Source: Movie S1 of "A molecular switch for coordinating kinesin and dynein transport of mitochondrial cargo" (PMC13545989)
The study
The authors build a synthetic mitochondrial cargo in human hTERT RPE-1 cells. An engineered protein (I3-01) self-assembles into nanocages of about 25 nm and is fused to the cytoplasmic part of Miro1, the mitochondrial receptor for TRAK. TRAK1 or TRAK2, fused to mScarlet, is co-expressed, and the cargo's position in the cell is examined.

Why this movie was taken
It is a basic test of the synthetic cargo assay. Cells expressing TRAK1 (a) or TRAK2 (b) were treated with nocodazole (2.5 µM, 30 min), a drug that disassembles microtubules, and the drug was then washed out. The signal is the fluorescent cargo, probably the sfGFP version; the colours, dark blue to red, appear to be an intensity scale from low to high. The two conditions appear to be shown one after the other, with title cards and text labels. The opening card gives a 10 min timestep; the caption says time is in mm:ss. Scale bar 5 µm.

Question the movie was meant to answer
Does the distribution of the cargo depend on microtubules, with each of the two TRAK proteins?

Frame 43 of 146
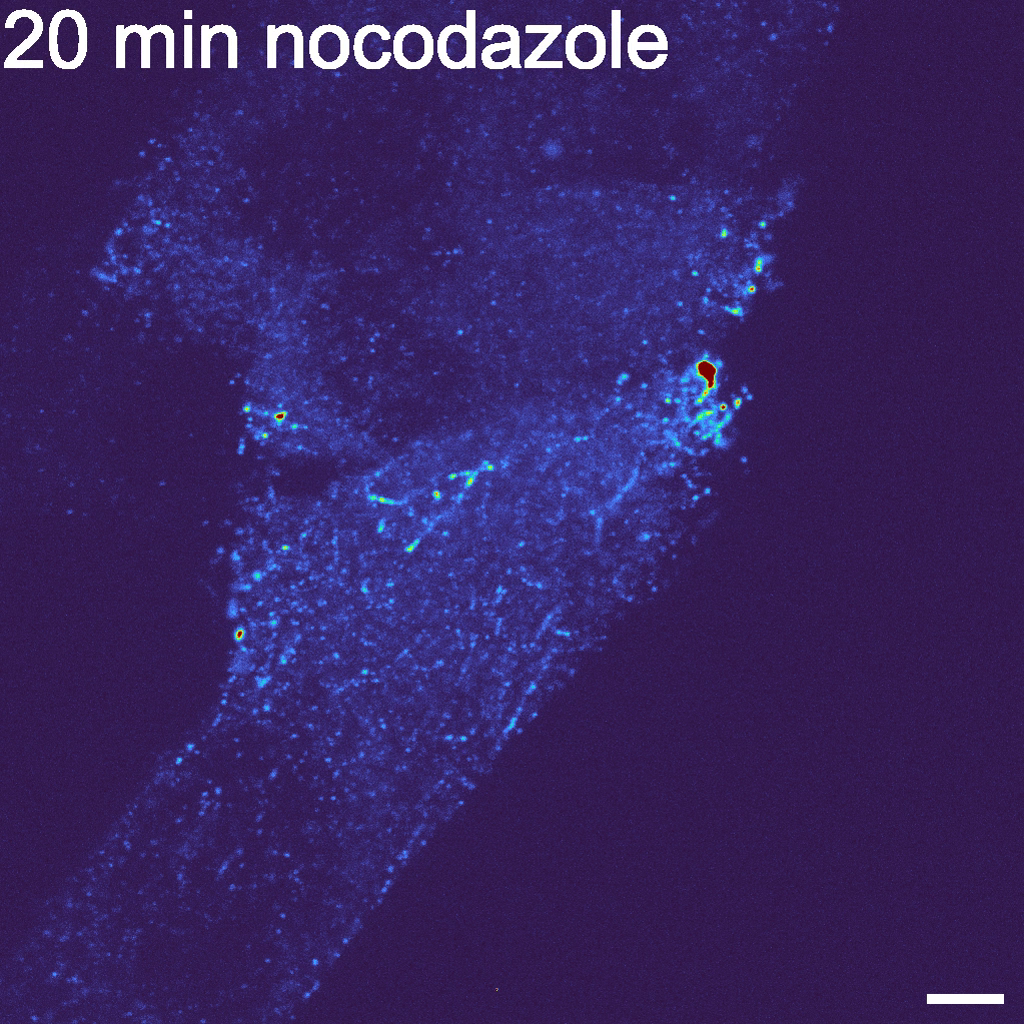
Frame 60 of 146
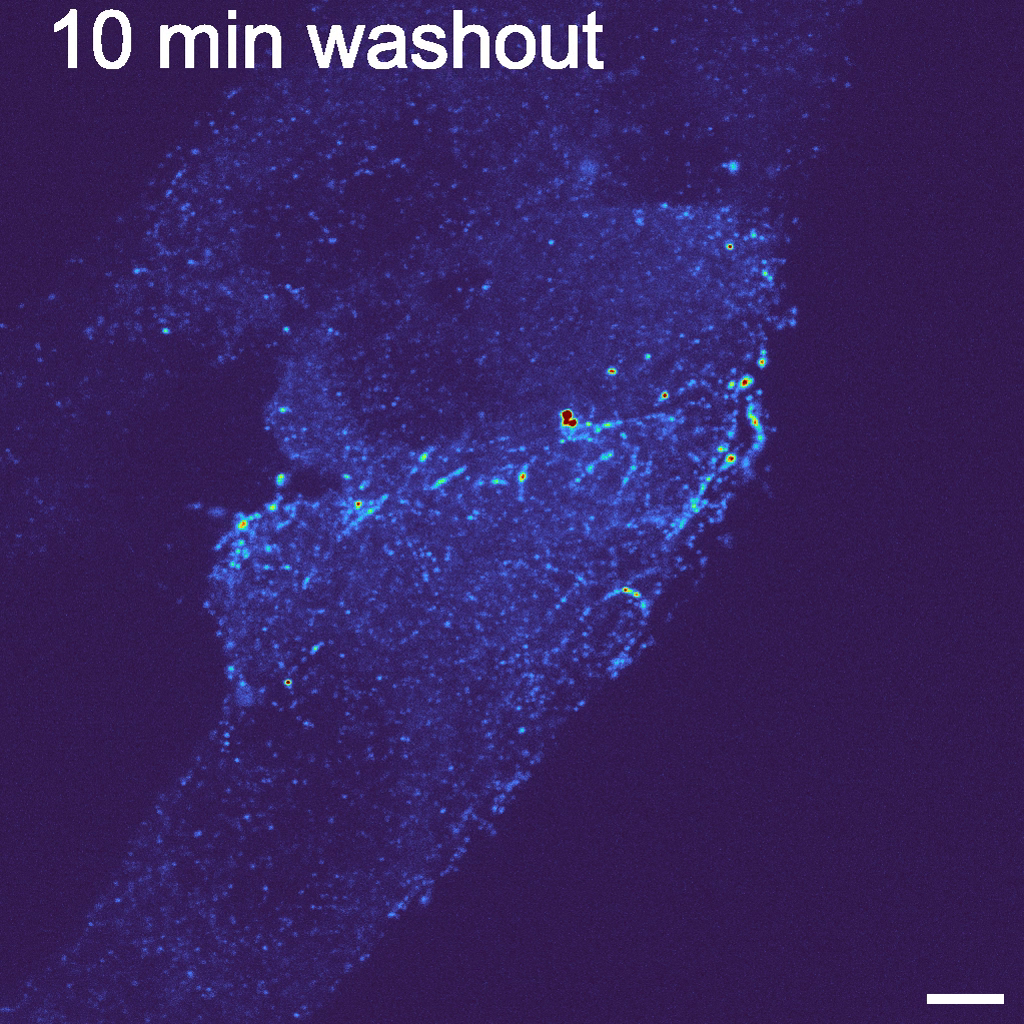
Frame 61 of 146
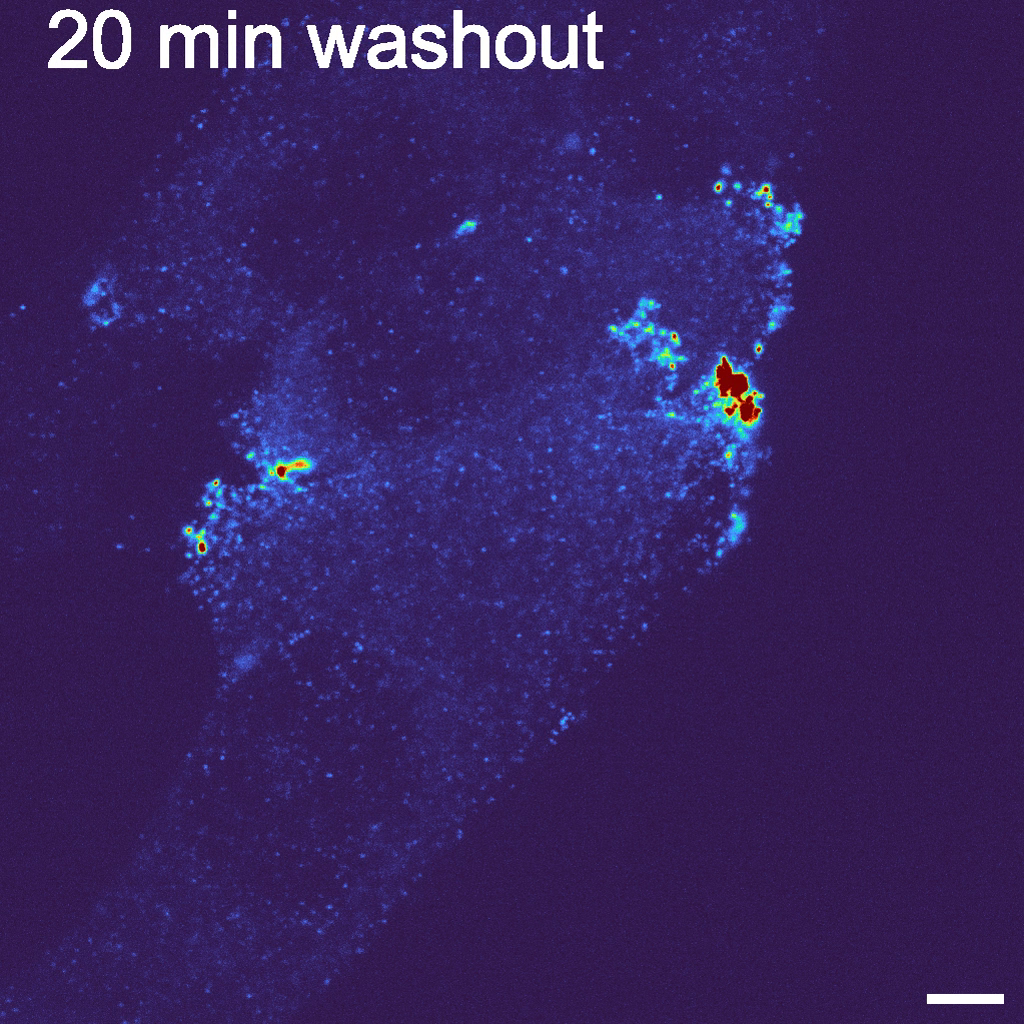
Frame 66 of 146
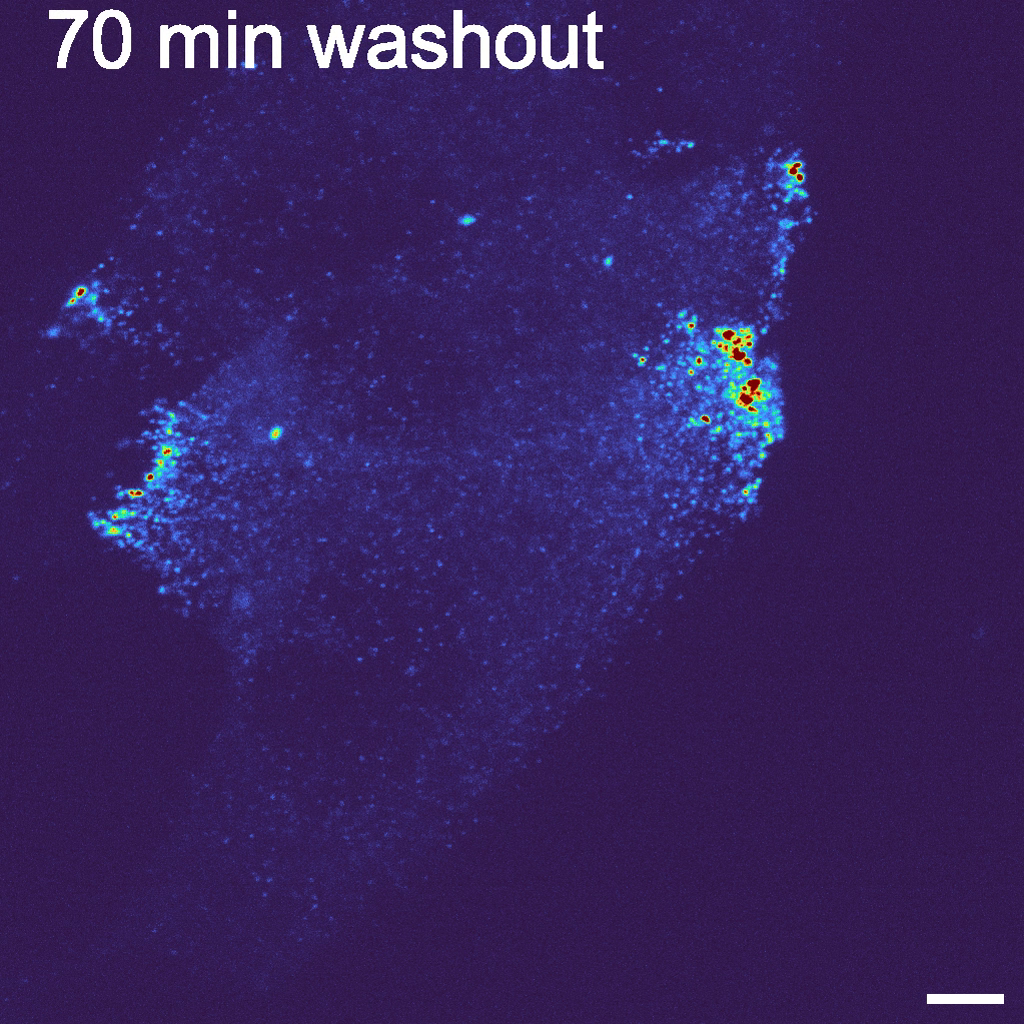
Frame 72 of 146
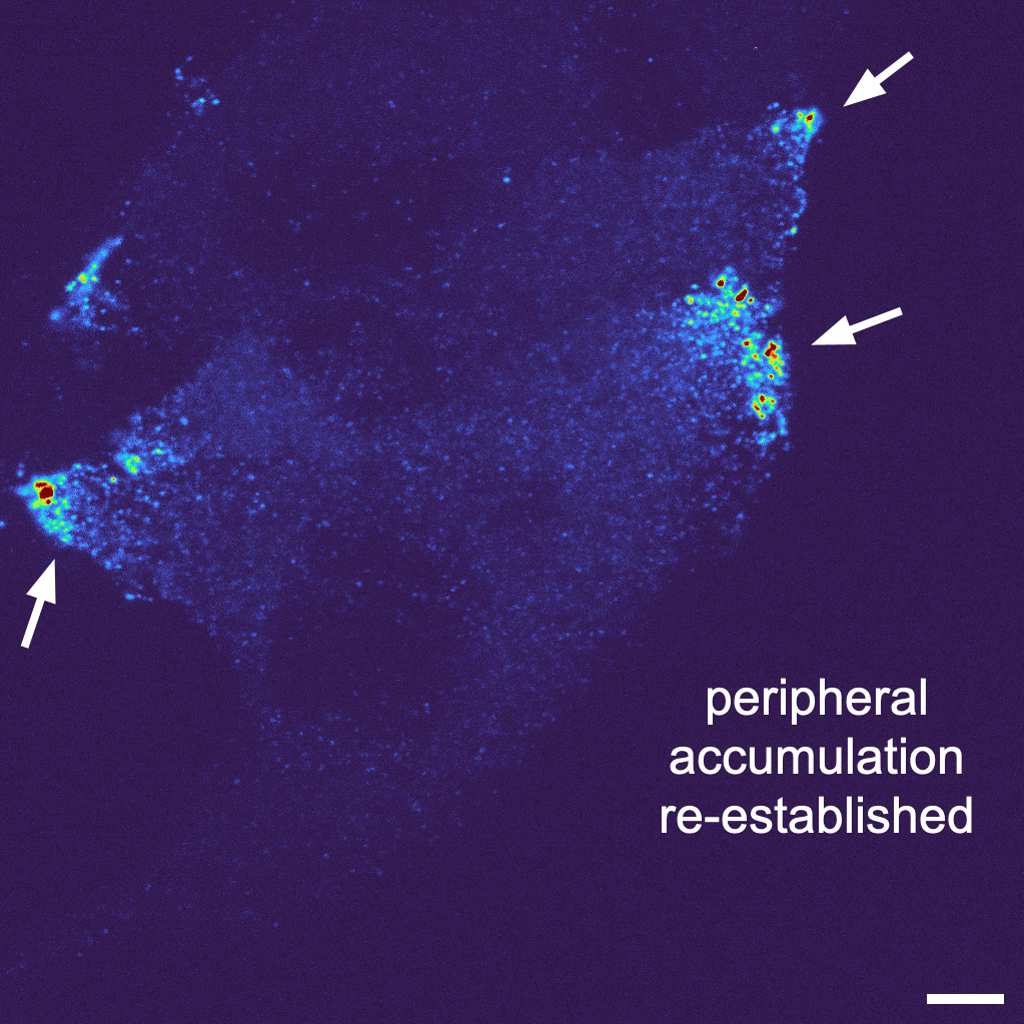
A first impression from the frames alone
Cages with either TRAK collect on a sparse set of filaments during nocodazole, then leave when the drug is removed. Seen: as the normal pattern breaks up, cages line beaded segments and curves. These were absent or inconspicuous before the drug, became most prominent at 30 min, and were gone by 20 min of washout with TRAK1 and mostly by 10-20 min with TRAK2. The authors' labels mention only reduced accumulation. Established: nocodazole often spares a subset of long-lived, modified microtubules. Inference: the filaments are this subset, holding cages that can no longer spread over the full array. TRAK may also have its own lattice affinity or stabilise the microtubules it occupies. Actin bundles, intermediate filaments and mitochondria are not excluded.

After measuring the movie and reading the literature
Mitochondrial cargo cages line up on drug-surviving filaments
In four cells of two recordings (one with TRAK1, three with TRAK2), artificial mitochondrial cargo formed strings of beads along a few thin, often curved lines during nocodazole, probably microtubules that survived the drug, and the long strings were gone within about 20 minutes of washout in the two cells counted over time.

What cannot be tested comes first. There is no tubulin channel, no nocodazole control without TRAK, no motor mutant in the drug and no fast imaging in the drug, so the identity of the lines and the cause are inferred.

What is seen is sound. As TRAK1 cargo leaves the cell edge and TRAK2 cargo leaves the centrosome, cages appear as beads on a few thin lines, some hooked or hairpin-shaped, in 4 of at least 5 visible cells: one TRAK1, three TRAK2. In both cells counted over time, long lines peak at 30 min of drug: 0 before, 5 at 30 min, 4 at 10 min washout and 0 at 20 min for TRAK1; 1, 7, 1 and 0 for TRAK2; none in shuffled images. Nine chosen lines measure 3.6 to 13.5 um with 85-100% bead coverage; all exceed the 95th percentile of random paths and seven exceed the maximum.

Several measurements limit the claim. With a lenient threshold the count barely rises, from 8 to 10 and from 6 to 10, and linear signal already exceeds its null before the drug. Strict segments hold only 3-4% of cell signal, a lower bound, so most cages are elsewhere. Persistence in place is mixed: two map comparisons favour it, one is marginal, one is against, and almost no line was re-found individually 10 min earlier or later. The '0 min washout' frames repeat the 30 min frames.

The lines are about as wide as single cages, against mitochondria; hairpins and loss on washout speak against actin; lines of 10 um or more make motion trails unlikely. Microtubules spared by nocodazole fit best: they are few, acetylated and often curved, and kinesin-1 prefers stable ones. TRAK1, and probably TRAK2, can bind microtubules in vitro. The simplest cause is that motor-linked cages share the few remaining tracks. Unmasking of cages already there, or stabilisation by TRAK overexpressed about a hundredfold, is not excluded.

The source paper prints these frames in fig. S3B, where the lines can be seen, but the text and legends read do not mention them. The nearest opened paper, PMC2749942, already shows kinesin-1 vesicles on stable microtubules. What is left is the same behaviour for Miro1 cages with both TRAKs during drug and washout, in four cells: real, unremarked and largely expected. Its use is as a caution that 30 min at 2.5 uM may leave tracks. Tubulin staining with and without TRAK would decide.

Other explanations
1. TRAK or motor overload stabilises the microtubules it occupies (still microtubules). For: TRAK overexpressed about 100-fold (fig. S3 legend); overexpressed binders can alter microtubules (PMC9998657). Against: drug-spared microtubules are found in cells without exogenous TRAK. Untested here; about 0.15.
2. Unmasking: cages were on these lines before, hidden among others. For: pre-drug ridge signal above null, and lenient counts barely change. Against: no raised contrast at the traced places before the drug, weak because cells move. Not excluded; about 0.2, and it overlaps with redistribution.
3. Motion trails: a cage moving during the z-stack of a maximum projection (fig. S3B; cages about 1 um/s). For: poor re-finding of lines after 10 min. Against: a 10-13 um line needs about 10 s from one cage; stack duration is not known. About 0.05.
4. Actin fibres: hooks, hairpins and loss on nocodazole washout argue against. About 0.02.
5. Intermediate filaments: curvature fits; loss by 20 min washout and the known binding partners do not. About 0.04.
6. Mitochondria: beaded lines only one spot wide argue against. About 0.03.
7. Noise or display: shuffled images give no strict objects. About 0.01.

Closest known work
Nearest, PMC2749942 (opened): kinesin-1 and VSVG vesicles travel preferentially on stable acetylated microtubules in COS cells (vesicles 68%). Same: kinesin-1 cargo on a stable subset. Differs: no TRAK, no drug-induced redistribution in the passages read.
PMC9998657 (opened): rigor kinesin-1 decorates stable, curved microtubules in speckles. Same look; differs: an immobile motor, not adaptor-bound cargo.
PMC7305210 (opened): TRAK1 diffuses on microtubules and tethers mitochondria in vitro.
PMC8319186 (opened): motor-independent TRAK2 diffusion on microtubules.
PMC10011603 (opened): reconstituted Miro1/TRAK transport; the passages read do not address spared microtubules.
PMC7710357 (abstract only): KIF5B binds fresh ends poorly.
Left as new: Miro1 cages with TRAK1 and with TRAK2 on lines that become prominent in nocodazole and clear on washout, in 4 cells. I found no such report in 10 title-and-abstract searches; this is not proof of absence.

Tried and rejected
A first ridge script gave no output and was rewritten. Strict segmentation found only 13-18 um of line per region and missed obvious curls. Ridge correlation with pre-drug frames had no peak above background, so pre-existence is not shown. Persistence at fixed positions: 2 comparisons for, 1 marginal and 1 against, and individual re-traces against; my earlier statement that the same lines persist is withdrawn. Movie S2 cannot test the point. Whether cages on the lines move or are parked cannot be read at 10 min steps.

